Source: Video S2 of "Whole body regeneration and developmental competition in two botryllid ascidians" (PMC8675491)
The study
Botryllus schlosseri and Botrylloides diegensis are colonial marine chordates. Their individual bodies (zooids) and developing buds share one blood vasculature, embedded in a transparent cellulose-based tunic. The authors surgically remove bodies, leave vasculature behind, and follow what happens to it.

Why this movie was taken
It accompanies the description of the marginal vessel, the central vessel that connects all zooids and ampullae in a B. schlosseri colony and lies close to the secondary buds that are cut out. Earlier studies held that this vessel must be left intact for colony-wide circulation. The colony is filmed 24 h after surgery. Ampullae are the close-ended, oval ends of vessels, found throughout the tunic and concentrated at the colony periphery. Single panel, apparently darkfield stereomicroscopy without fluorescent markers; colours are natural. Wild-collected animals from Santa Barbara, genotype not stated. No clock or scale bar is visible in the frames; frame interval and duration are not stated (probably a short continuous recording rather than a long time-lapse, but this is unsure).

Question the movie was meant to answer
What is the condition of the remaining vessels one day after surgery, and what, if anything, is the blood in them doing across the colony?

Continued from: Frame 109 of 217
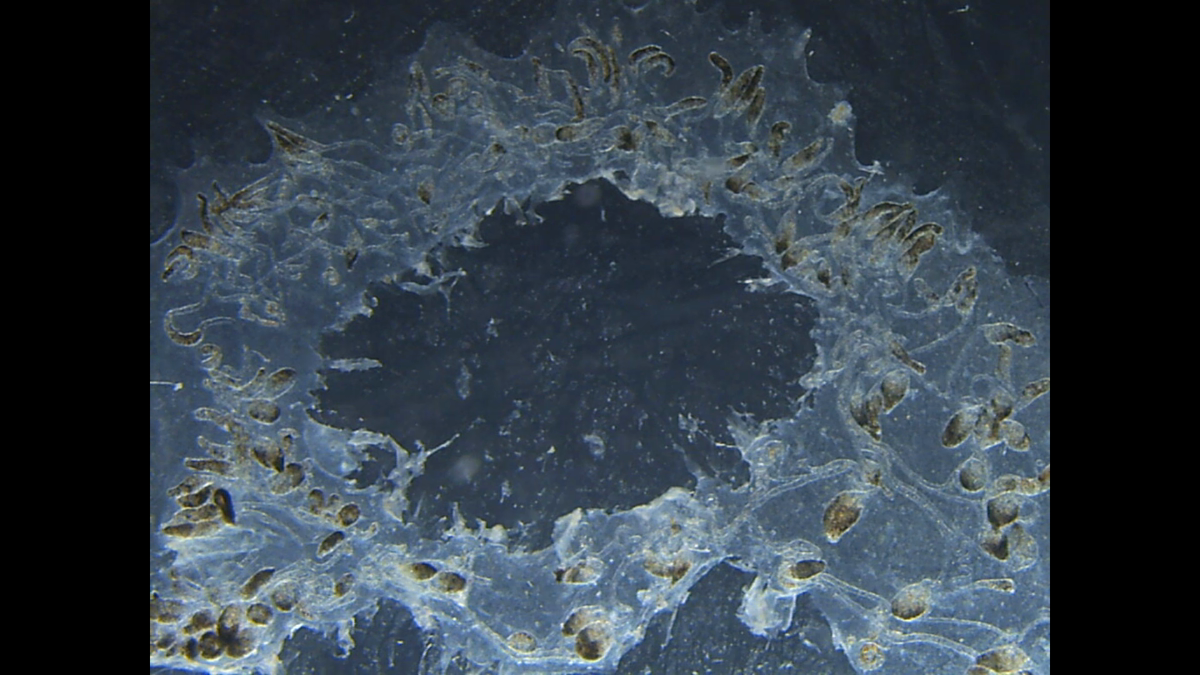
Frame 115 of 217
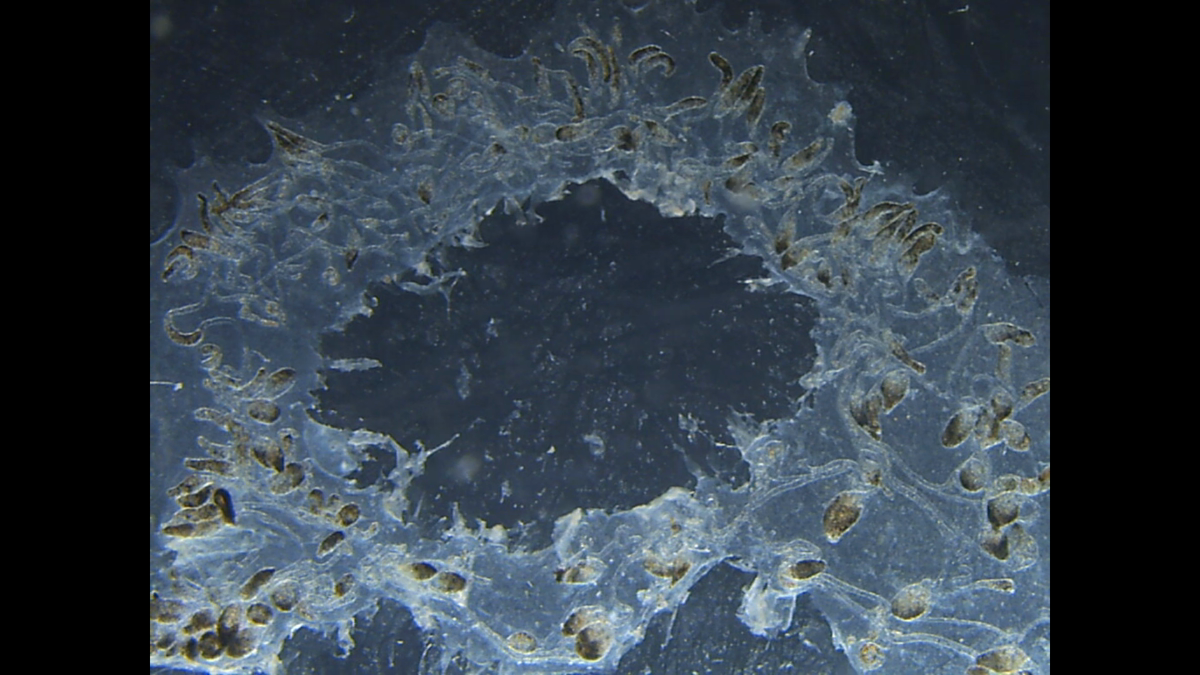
Blood at the top of the upper border changes direction at about frame 110, so the main routes around the wound, apart from the still lower right vessel, now carry blood opposite to their starting direction or, in the bottom vessel, on toward the lower left. Leftward flow over the tunic bridge is strong, and cells keep leaving the rounded right-hand ampulla as it narrows.

The reversal therefore took many tens of frames to pass from the lower right to the upper border. Slow, staggered changes of this kind fit a set of ampullae filling and emptying out of step better than one heart-like beat. One ampulla just above the right side of the wound looks paler, but a blurred particle has drifted over it in the water. Its outline is unchanged, so this is veiling, not emptying.

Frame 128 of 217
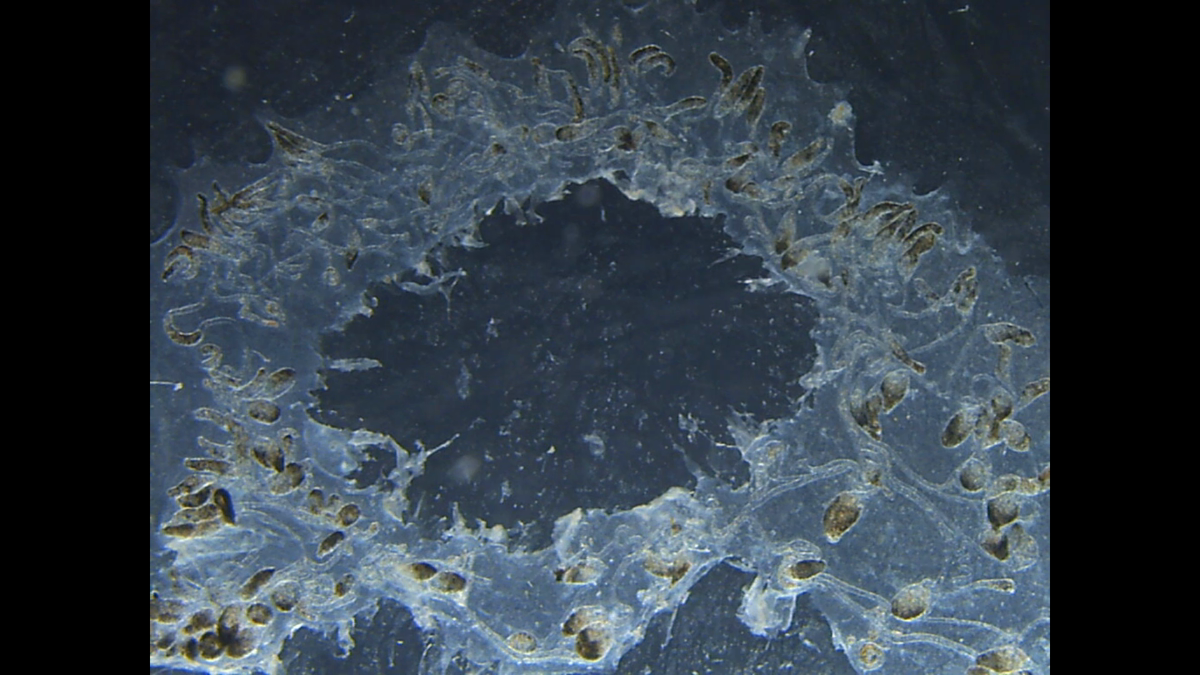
The reversed circulation is established. Blood leaves the right-hand ampullae, crosses the tunic bridge toward the left, and gathers speed from right to left along the upper border. The rounded ampulla and its larger neighbour on the far right both narrow as their vessels drain, and ampullae near the bottom of the colony are also smaller than at the start while the bottom vessel carries blood toward the lower left. In the lower left cluster, by contrast, blood now moves away from the ampullae.

The ampullae are therefore not all in step: some regions are narrowing while a few, including one on the left, are still wider than at the start. The ampulla at the upper right of the wound that had looked pale is dark again with the same outline, because the blurred particle in the water has moved on to vessels nearer the wound edge.

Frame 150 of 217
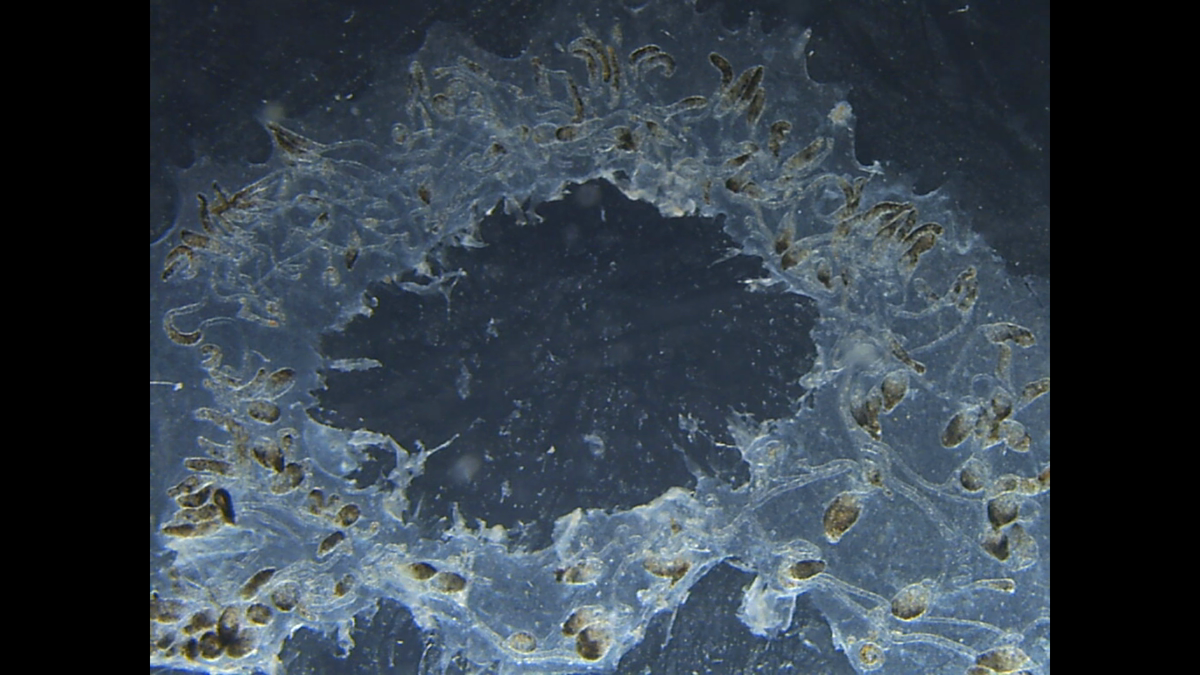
The right-hand ampullae keep emptying. The plump one to the lower right of the wound has returned to its starting width, and the larger one on the far right is now several per cent narrower in area than at the start. Blood moves away from them along the pale vessels, over the tunic bridge toward the left, and right to left along the upper border. The long pale vessel at the lower right, which had come to rest, starts again at about frames 137 to 144, still toward the right wound edge.

Flow on the bridge and in the bottom vessel is slowing, as expected if the pressure difference that drove this phase is running down. Ampullae beside the right wound edge seem to reappear, but they have only been uncovered by the blurred particle drifting in the water.

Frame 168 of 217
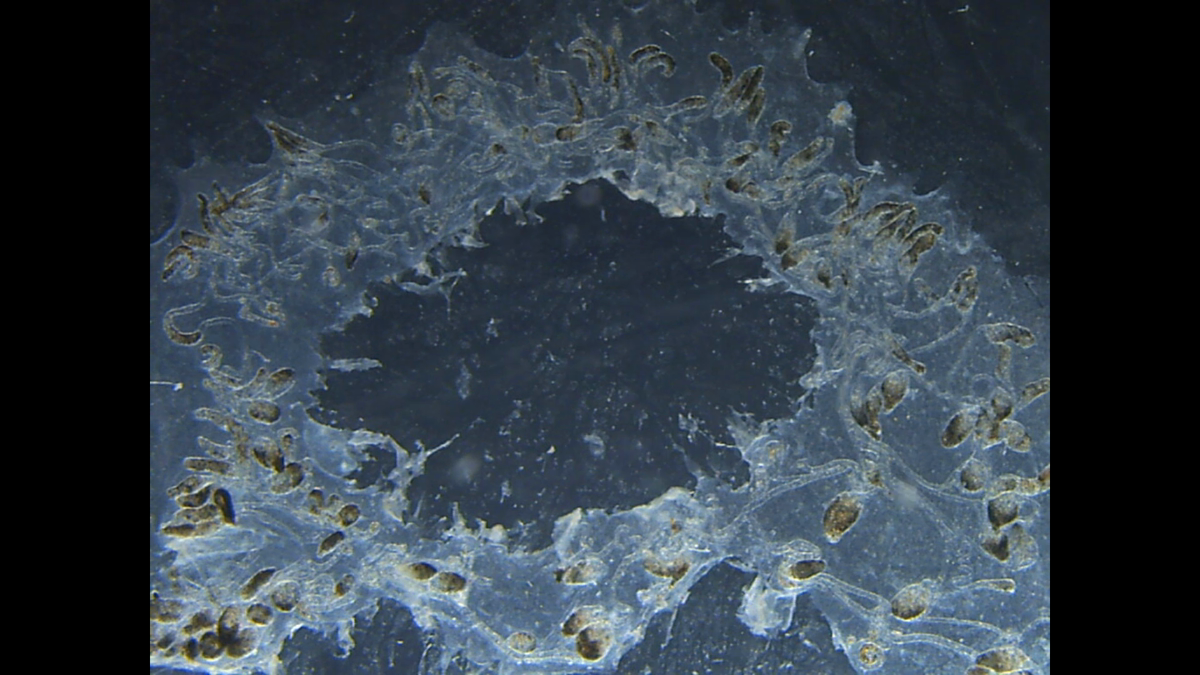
Blood flow is beginning to change phase again. The stream from the right wound edge to the tunic bridge slows almost to a stop, and the bottom vessel is nearly still. Outflow from the rounded right-hand ampulla remains brisk, and blood continues from right to left along the upper border. Blood is therefore being redirected within the network, not simply coming to a halt.

The far right ampullae continue to narrow, with no sign that they have begun to refill. A pale patch that passes over the paired ampullae beside the right wound edge and onto the vessels beyond could be mistaken for a bolus. It is the blurred particle in the water: it is broader than the vessel and crosses open tunic, whereas the moving blood cells stay within the vessel walls.

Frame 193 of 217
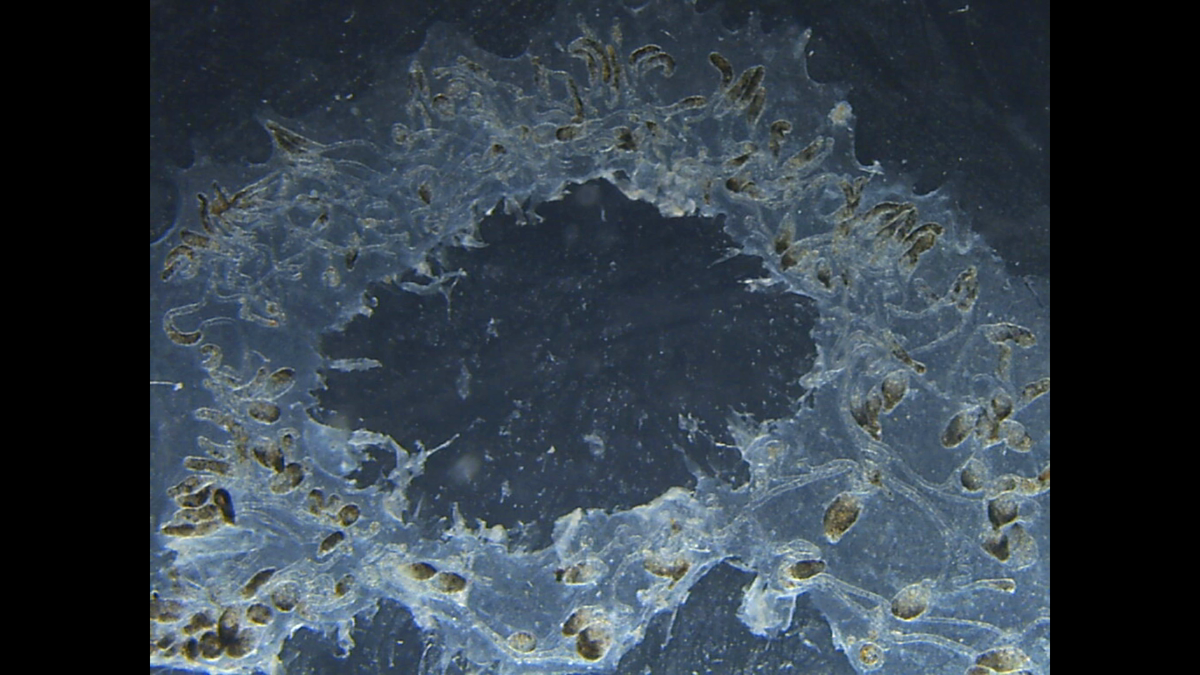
A second reversal starts below the wound. At about frame 170 blood in the vessel between the tunic bridge and the right wound edge turns and moves weakly back toward the right, as it did at the start, and at about frame 184 the bottom vessel also turns. Blood still reaches the junction from the lower right, and some continues leftward over the bridge at reduced speed. The same vessels have thus carried blood in both directions more than once, with no visible heart.

The long lower right vessel speeds up toward the right wound edge, and the upper border still flows from right to left. The far right ampulla goes on narrowing. One ampulla at the bottom of the colony, narrowest earlier, is widening again, so regions differ in phase. A second blurred particle near the left wound edge is drifting in the water.

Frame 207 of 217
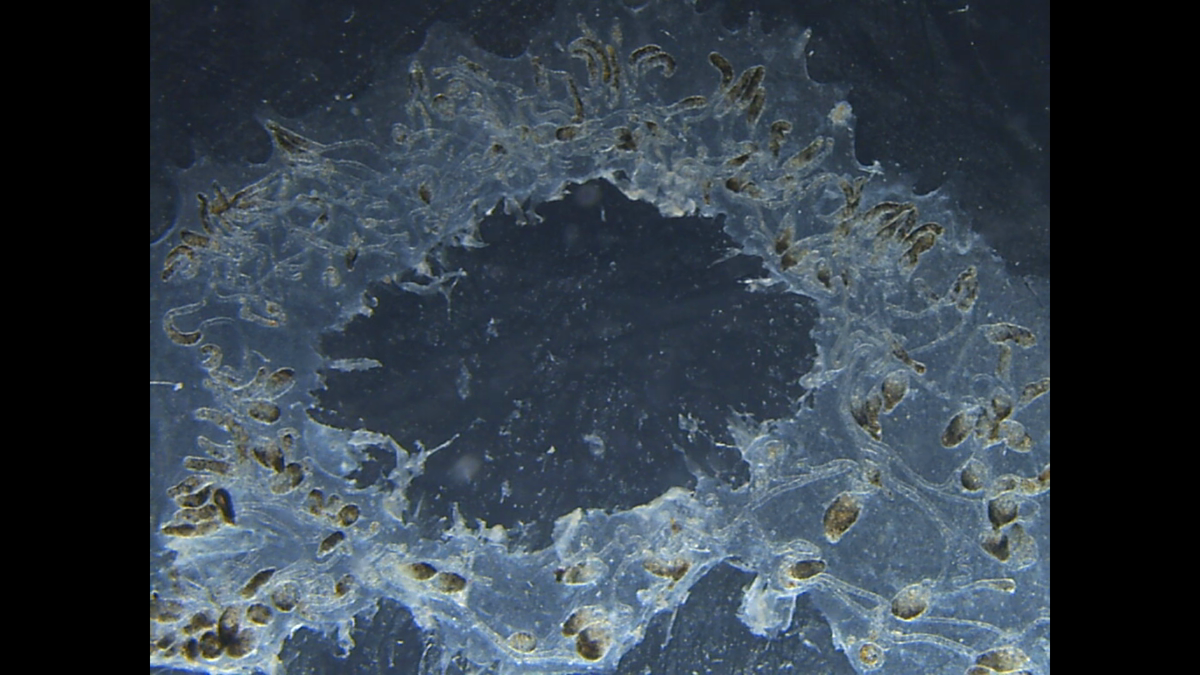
Blood keeps circulating, with the upper border now its most conspicuous path. Cells there run quickly from right to left, and in the left-hand stretch they move faster than they have since the reversal. The slight tonal changes in slender vessels above and to the left of the wound may partly reflect these passing cells, although they cannot be assigned to individual ones.

Below the wound, the vessel from the tunic bridge carries a weak current toward the right wound edge, the remaining leftward flow over the bridge is slow, and the bottom vessel has a weak reversed flow. Blood from the lower right continues toward the junction and the right wound edge. The frayed margin does not move and no cells stream out of it, so the network holds enough pressure for flow without visible leakage. The second blurred particle drifts onward over the lower left vessels, independent of them.

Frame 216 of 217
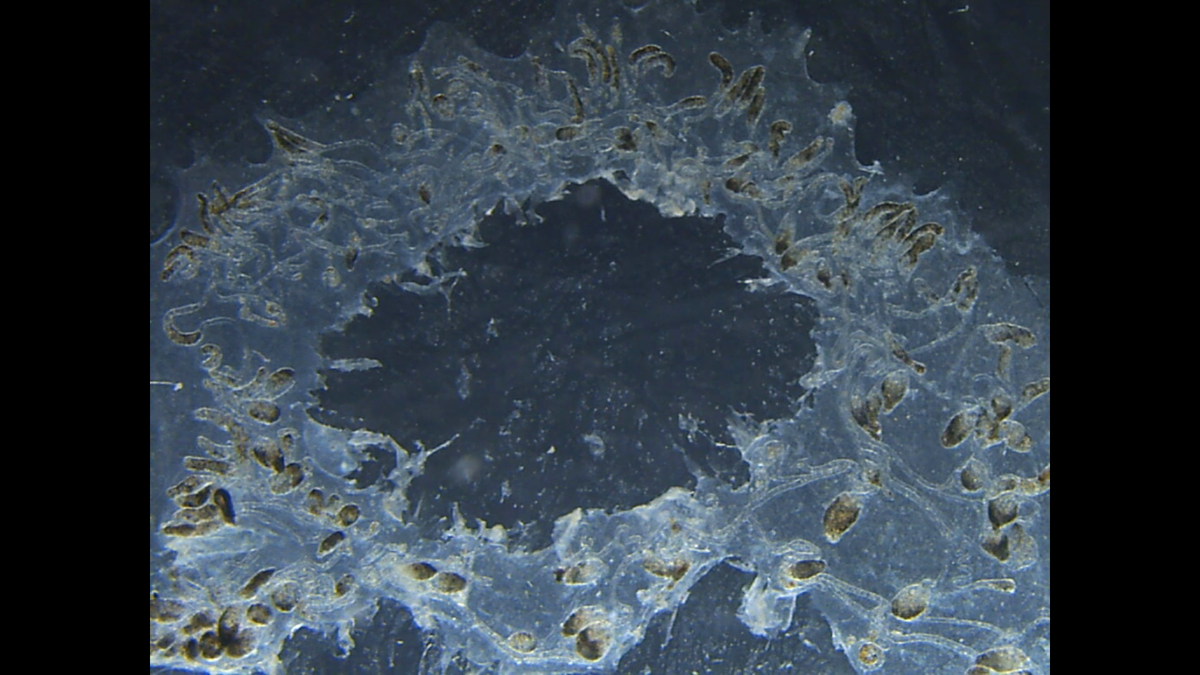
The vascular bed ends the recording with blood still in motion. Cells run from right to left along the upper border and away from the right-hand ampullae, while flow over the left arm of the tunic bridge has slowed nearly to a standstill and its right arm carries a weak current toward the right wound edge. The far right ampulla has narrowed to about nine-tenths of its starting area; the plump one nearer the wound, after filling and emptying, is slightly smaller than at the start.

Across the movie, then, vessels one day after surgery carry blood in alternating directions around most of the wound, and ampullae change volume in different phases. In *Botrylloides diegensis*, flow during the first 24 h after surgery is driven by the remaining ampullae (PMC7477574). That is the likely pump here, although the movie does not show active contraction directly. Flow is lost from view at a few places, chiefly on the left, so a complete marginal loop is not proved.

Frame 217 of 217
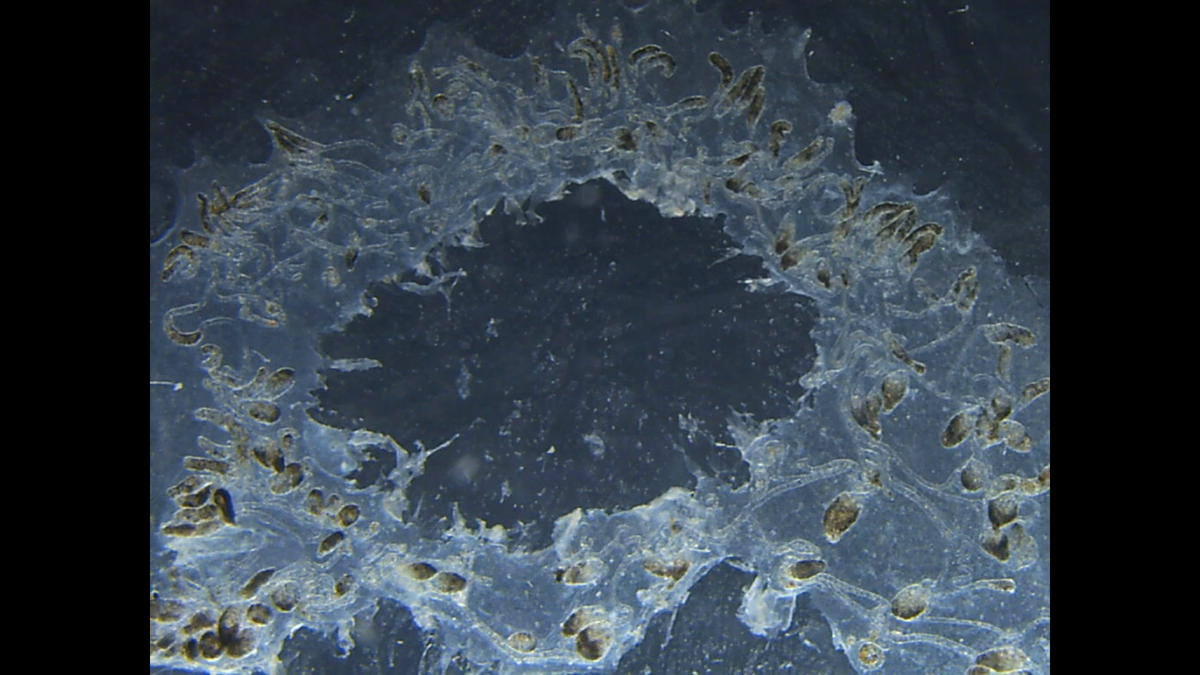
This single-frame step shows no new phase of circulation. One frame is too short to see an ampulla change width, and it adds nothing to the directions already followed up to here.

The final state is therefore the one just described: a heartless-looking vascular bed whose vessels remain open and carry blood cells one day after surgery, with the upper border flowing from right to left and flow across the tunic bridge close to a turning point. The bridge has carried blood both ways, so it joins the regions on either side. Whether the vessel within it is the original marginal vessel, a side branch or a connection made after the cut cannot be told from this recording.

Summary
In an intact *Botryllus* colony, zooid hearts drive blood through shared, epithelium-lined vessels, and blind-ended ampullae contract and store blood cells. Here the bodies were removed 24 h earlier, leaving a tunic gap bordered by tangled vessels and pigmented ampullae, with no recognisable zooid. Times are frame numbers because the real interval is unknown.

The vessels carry moving blood throughout the movie. At first (frames 1–60) fine pale blood cells run from left to right along the upper border, rightward across the tunic bridge below the wound, and out toward ampullae on the right and lower left. A few branches turn early, at frames 7–34. The main reversal spreads through the network at frames 64–110: blood then leaves the right-hand ampullae, crosses the bridge toward the left, and runs from right to left along the upper border. A second turn begins below the wound at frames 170–185. Right-hand ampullae swell until about frames 53–84 and then narrow, by a few per cent to about 10% in area, while ampullae at the bottom of the colony follow a different time course. Pigmented cells stay packed in many ampullae. Apparent paling and refilling beside the upper right wound (frames 22–32 and 109–150) comes from particles in the water. The cut margin neither closes nor visibly bleeds.

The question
The movie answers this well for flow. One day after surgery many vessels are open, and blood moves through them on all sides of the wound, reversing direction, with no visible heart. Blood crosses the tunic bridge both ways. The active vessels trace a nearly continuous path around the wound, but flow is lost from view on the left side and for short stretches at the top and upper right, so a closed loop is not shown.

The ampullae are the likely pump: an ampulla's narrowing coincides with outflow in its own vessel, reversals are staggered, and flow changes smoothly with no evident beat, although the unknown frame interval could hide one. In *Botrylloides diegensis*, flow after surgery is driven by the remaining ampullae (PMC7477574), and *Botryllus* vessels have slow rhythmic contractions of their own (PMC9720745). The movie does not separate active contraction from elastic recoil, identify the marginal vessel, or test whether it is required.

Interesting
1. Reversal takes tens of frames to spread from the lower right to the upper border. In intact colonies ampullae contract synchronously, especially at takeover (PMC9720745), so surgery may have broken the network into local pumps. Confidence is high for the staggering and low for the cause, with no uninjured control here. Film the same colony before and after surgery with a clock, and record ampullar widths.

2. Pigmented cells occupy only part of the lumen in several plump ampullae and keep their arrangement (frames 1–217) while paler cells stream through nearby vessels. They may be adherent, settled or too packed to move. I am confident of the pattern, unsure of the cause. Label blood cells, image at high magnification, and tilt the colony to test settling.

3. The rounded right-hand ampulla is widest near frame 70, and its vessel reverses at about frame 77. Contraction or recoil of that ampulla could drive the outflow, or it could respond passively to pressure elsewhere. Confidence is moderate for the timing, from one clear pair. Inhibit contraction in, or pinch off, a single ampulla while tracking flow in its vessel.

